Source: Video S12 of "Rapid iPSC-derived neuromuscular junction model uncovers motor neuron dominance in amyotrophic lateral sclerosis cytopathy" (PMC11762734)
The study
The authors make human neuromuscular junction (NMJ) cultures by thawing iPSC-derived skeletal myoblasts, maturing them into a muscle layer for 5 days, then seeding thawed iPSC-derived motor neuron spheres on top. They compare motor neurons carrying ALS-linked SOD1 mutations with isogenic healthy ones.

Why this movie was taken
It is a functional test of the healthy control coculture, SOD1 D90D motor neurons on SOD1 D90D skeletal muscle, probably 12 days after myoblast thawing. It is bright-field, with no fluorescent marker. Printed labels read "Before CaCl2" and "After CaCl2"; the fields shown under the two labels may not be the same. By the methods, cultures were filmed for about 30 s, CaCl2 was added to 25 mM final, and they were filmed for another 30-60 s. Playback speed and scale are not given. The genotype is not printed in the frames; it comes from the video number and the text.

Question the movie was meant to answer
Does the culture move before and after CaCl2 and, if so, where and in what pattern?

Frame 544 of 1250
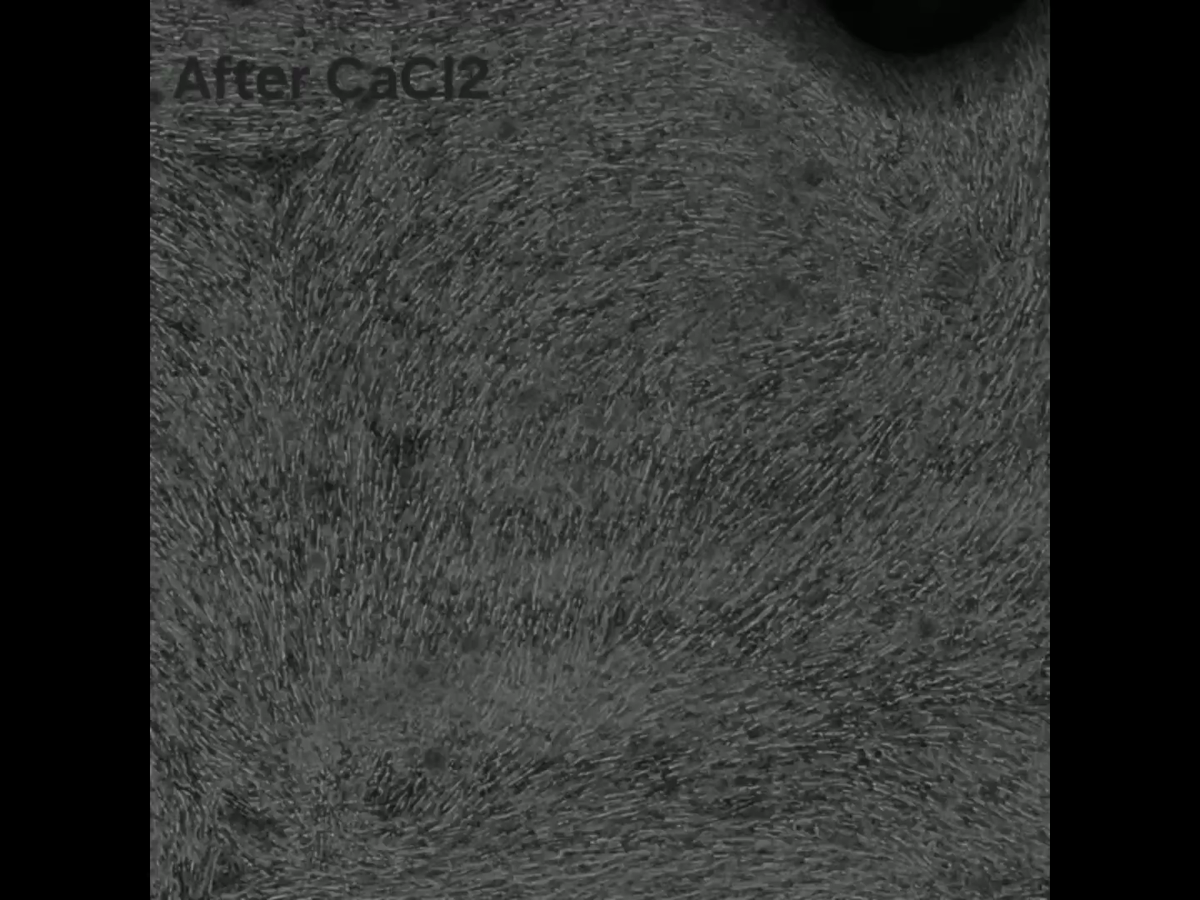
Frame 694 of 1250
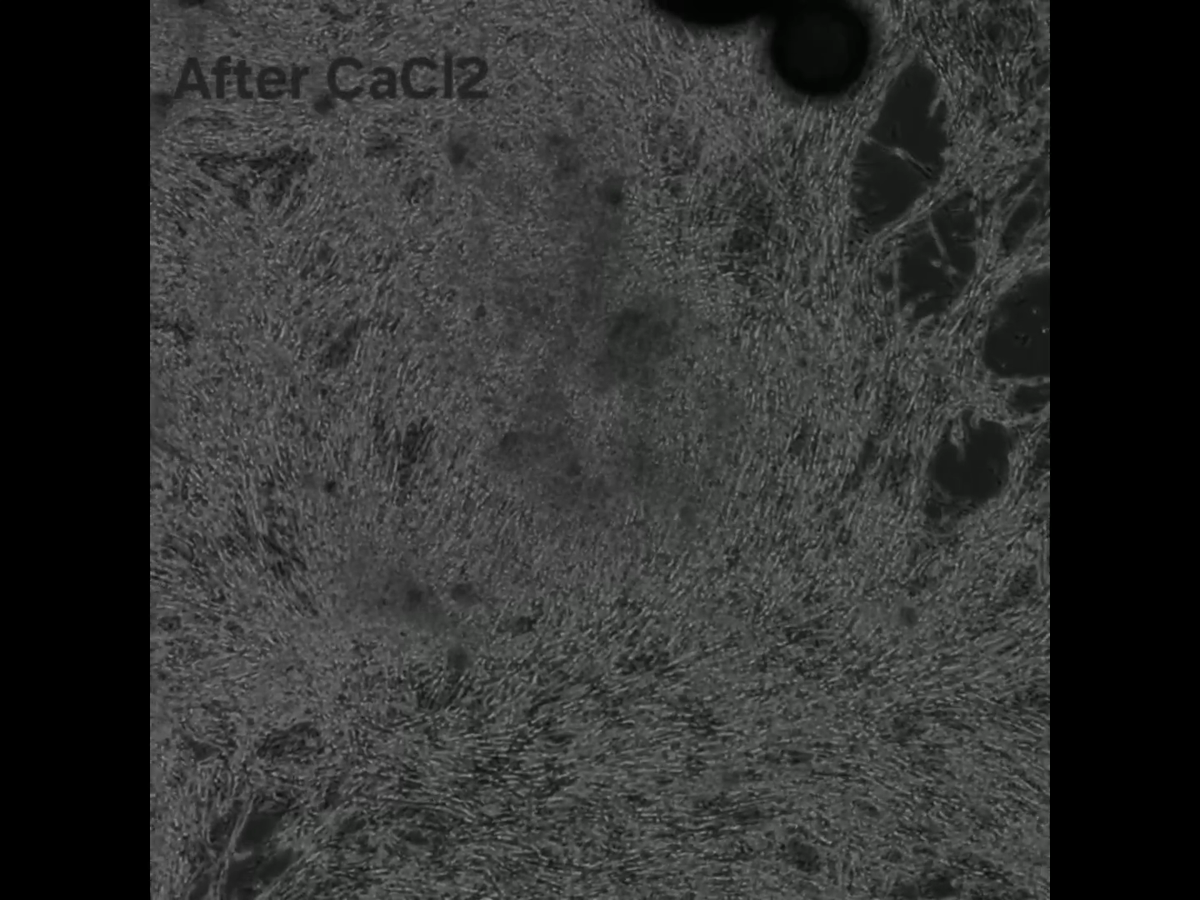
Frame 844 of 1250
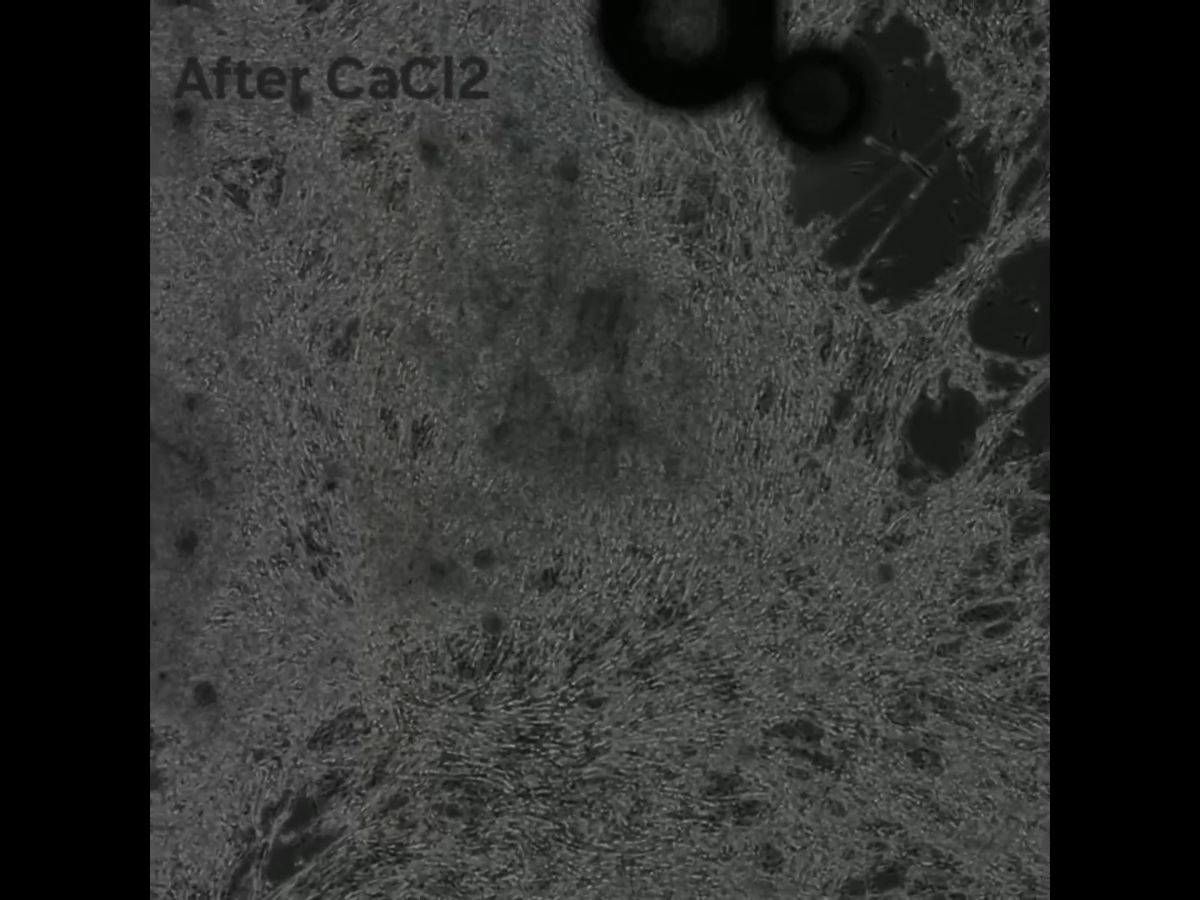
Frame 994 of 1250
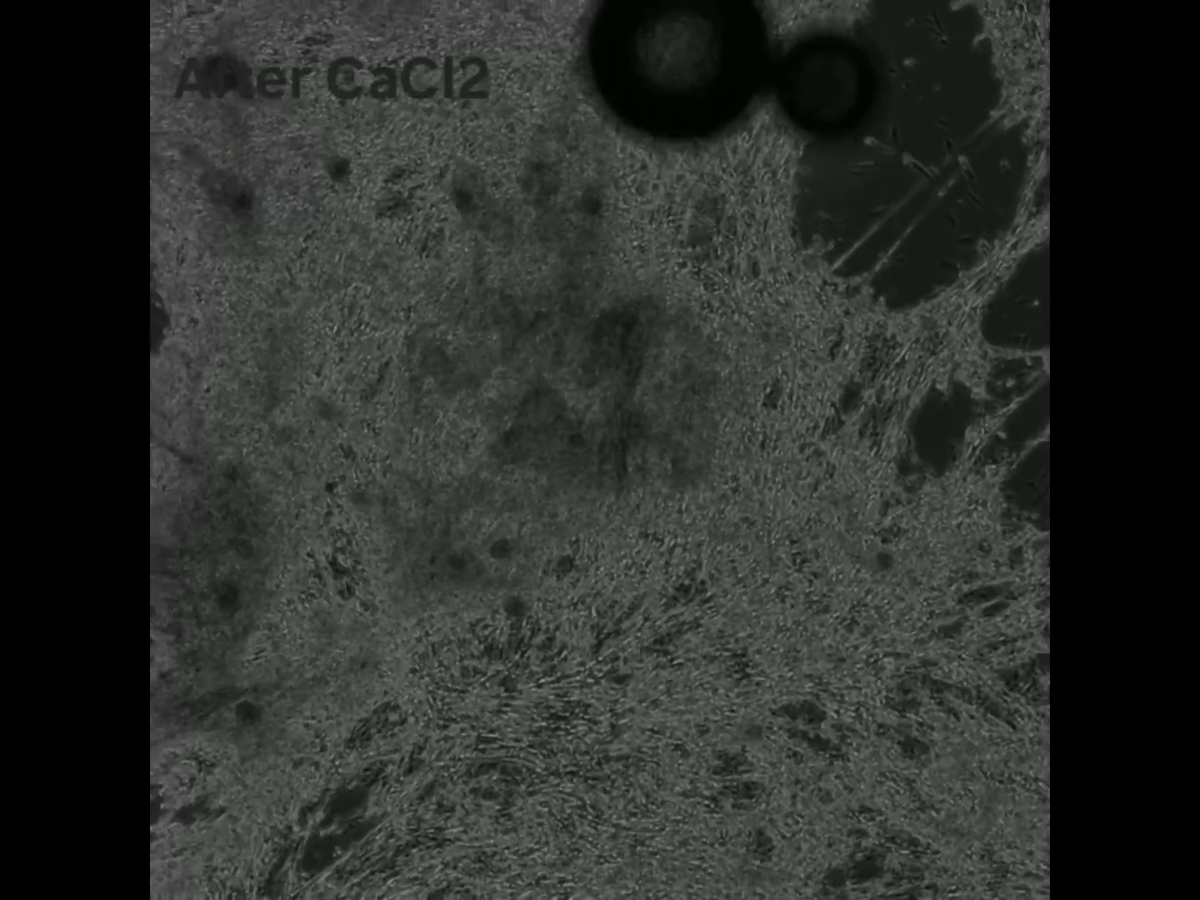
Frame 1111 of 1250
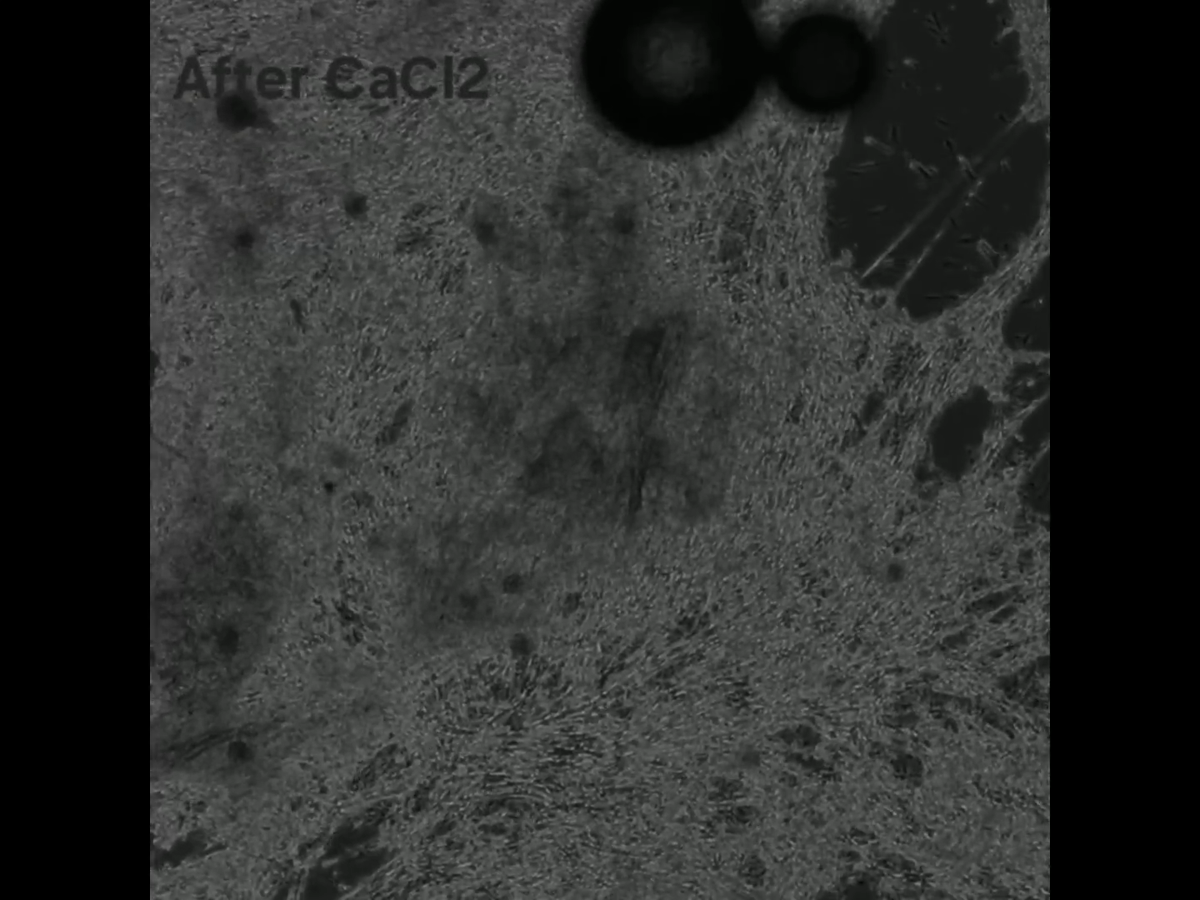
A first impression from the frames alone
The sheet switches from irreversible steps to a partly elastic beat, and the beat slows. Seen: the first four surges (peaks near frames 583, 610, 640, 673) each carry tissue inward with little return. From about 697 each surge is partly undone before the next. The interval goes from about 30 frames to about 50, with later gaps up to about 75. Inference: early pulls may sum before the muscle relaxes, or may peel the sheet off the dish so that it cannot return. The loose sheet would then recoil against surviving anchors, so one driver could produce both regimes. The slowing could be fatigue, falling neuron burst rate, reduced excitability from charge screening by 25 mM calcium, or slower store reloading. Established: raised divalent ions usually make membranes less excitable, so sustained beating in high calcium deserves explanation. Store-overload calcium oscillation in muscle is a speculative pacemaker that would not need nerves.

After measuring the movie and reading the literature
Muscle sheet's one-way pulls become two-way beating
In one filmed human nerve-muscle culture given calcium, the beat slowed from about once a second to about once every two seconds, and early pulls that shifted the tissue for good gave way to back-and-forth motion at different times in different parts of the field.

No test of cause was possible here, and the full pattern was found in one culture only: 0 of 3 other calcium movies repeat it.

After CaCl2 the healthy D90D nerve-muscle sheet pulses toward a point near the field centre. Two parts of the first reader's account hold. The early pulls are almost one-way: 3 of 3 windows reverse no more than 10% of their path. And the rhythm slows over 13 intervals, from 33 frames to about 50, then 78, 69 and 57. Nine of nine late beats line up with peaks in Fig. 7G at 29.4 frames per second, within 0.11 s, so that figure very probably plots this recording. The intervals are about 1.1 s early, assuming the same frame rate, then 1.65 s and 1.9-2.65 s. Duplicated frames do not explain this. Tracks agree with template matching to about 1 px, though only about half or fewer of the points could be checked in the early beats.

The single, whole-sheet switch near frame 697 is wrong. Upper right starts to return at about 671. On 3 of 3 beats from 748 to 840 it returns 12-21 px while lower left returns 0-4 px. The pause between beats cannot alone decide whether tissue returns.

Why regions differ is inference. Early upper-right pulls coincide with gap growth that is hardly undone, which suggests that yielding edges bank each pull. But upper-right return begins while that gap is growing fastest, lower-left gaps were not measured, and the late upper-left steps are partly a shift of the whole field. S8 ratchets without obvious gaps, and S9 returns most after its first large beat. I therefore put edge yielding at 45%, with building calcium contracture a strong rival or partner. 'Elastic' is doubtful: outward motion often speeds up until just before the next inward snap, as if other tissue were pulling. Bright-field cannot separate tearing from peeling.

The slowing is unexplained. S8 speeds up, S9 shows no clear trend, so it is not a general result of 25 mM calcium. Fatigue, nerve drive and calcium effects are untested in this culture. A muscle-only pacemaker is disfavoured by the authors' muscle-only and blocker results.

The paper says 'repeating contractions' and gives a rate; its trace shows slowing and steps without comment. The nearest paper opened shows contraction tearing smooth-muscle sheets in phases over minutes to hours; myotube delamination is also known. What remains new is modest: both kinds of motion on the same beats in one sheet.

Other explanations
1. Tonic calcium contracture that builds and saturates with twitches on top, about 30%; may coexist. For: Figs 6K and 7G show shifting baselines with ripples; S8 approaches a plateau without obvious gaps. Against: does not alone explain the different timing of neighbouring quadrants, unless contracture is itself uneven.
2. Summation of early contractions, about 15%. For: early intervals are shortest and inward creep lasts until the next beat. Against: lower left still does not return at 45-51 frames when upper right does (3 of 3 beats), so interval alone is not enough.
3. Active pull by phase-shifted tissue outside the region makes the 'return', rather than recoil: supported by the velocity timing and beat-averaged flow; compatible with the main account or rival 1; not separately tested.
4. Artefact, under 5% for the main motion: figure timing match, opposite motions in different regions, and late debris still. Label and bubbles corrupt flow at the top only.
5. For slowing: fatigue, falling neuron drive, charge screening, store reloading, mixing of added calcium. None separable. S8 speeding up weighs against a general effect of high calcium.
6. Muscle-only pacemaker: disfavoured by the authors' muscle-only and blocker results, not tested in this culture.

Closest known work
Nearest opened: PMC10008632 (passages read). Smooth muscle sheets tear when contraction beats adhesion; holes open in successive phases, modelled as viscoelastic fracture with elastic recoil; blebbistatin reduces detachment. Same: contraction-driven, stepwise hole opening. Differs: smooth muscle, minutes to hours, no rhythmic beat.
PMC11762734 (source, opened in parts): same recording plotted as intensity; slowing and stepping visible, not discussed.
PMC4924097 (passages read): cultured skeletal myotubes delaminate at about one week. Differs: loss over days, no beat-by-beat motion.
PMC13274700 (abstract opening only): fibroblast sheets contract on detachment; not rhythmic.
Left as new: in one culture, neighbouring regions show one-way and two-way motion on the same beats.

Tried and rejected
Frame difference as beat detector: corrupted by duplicated frames at 658-676, 862-898, 1051-1057, 1216.
First gap measure fell to zero late through a failed threshold; replaced by a texture mask, which still misses lower-left openings.
A check failed on a function argument; rerun as a check.
Reversal fraction by speed trough: kept for the early windows only, because it splits later beats.
Passive elastic recoil as sole account: rejected.
Beat interval as sole cause of no return: rejected on 3 of 3 beats.
A strict rule that return starts only when the gap stops growing: rejected, upper right returns from 671 while the gap still grows.
Slowing as a general effect of high calcium: not supported (S8).

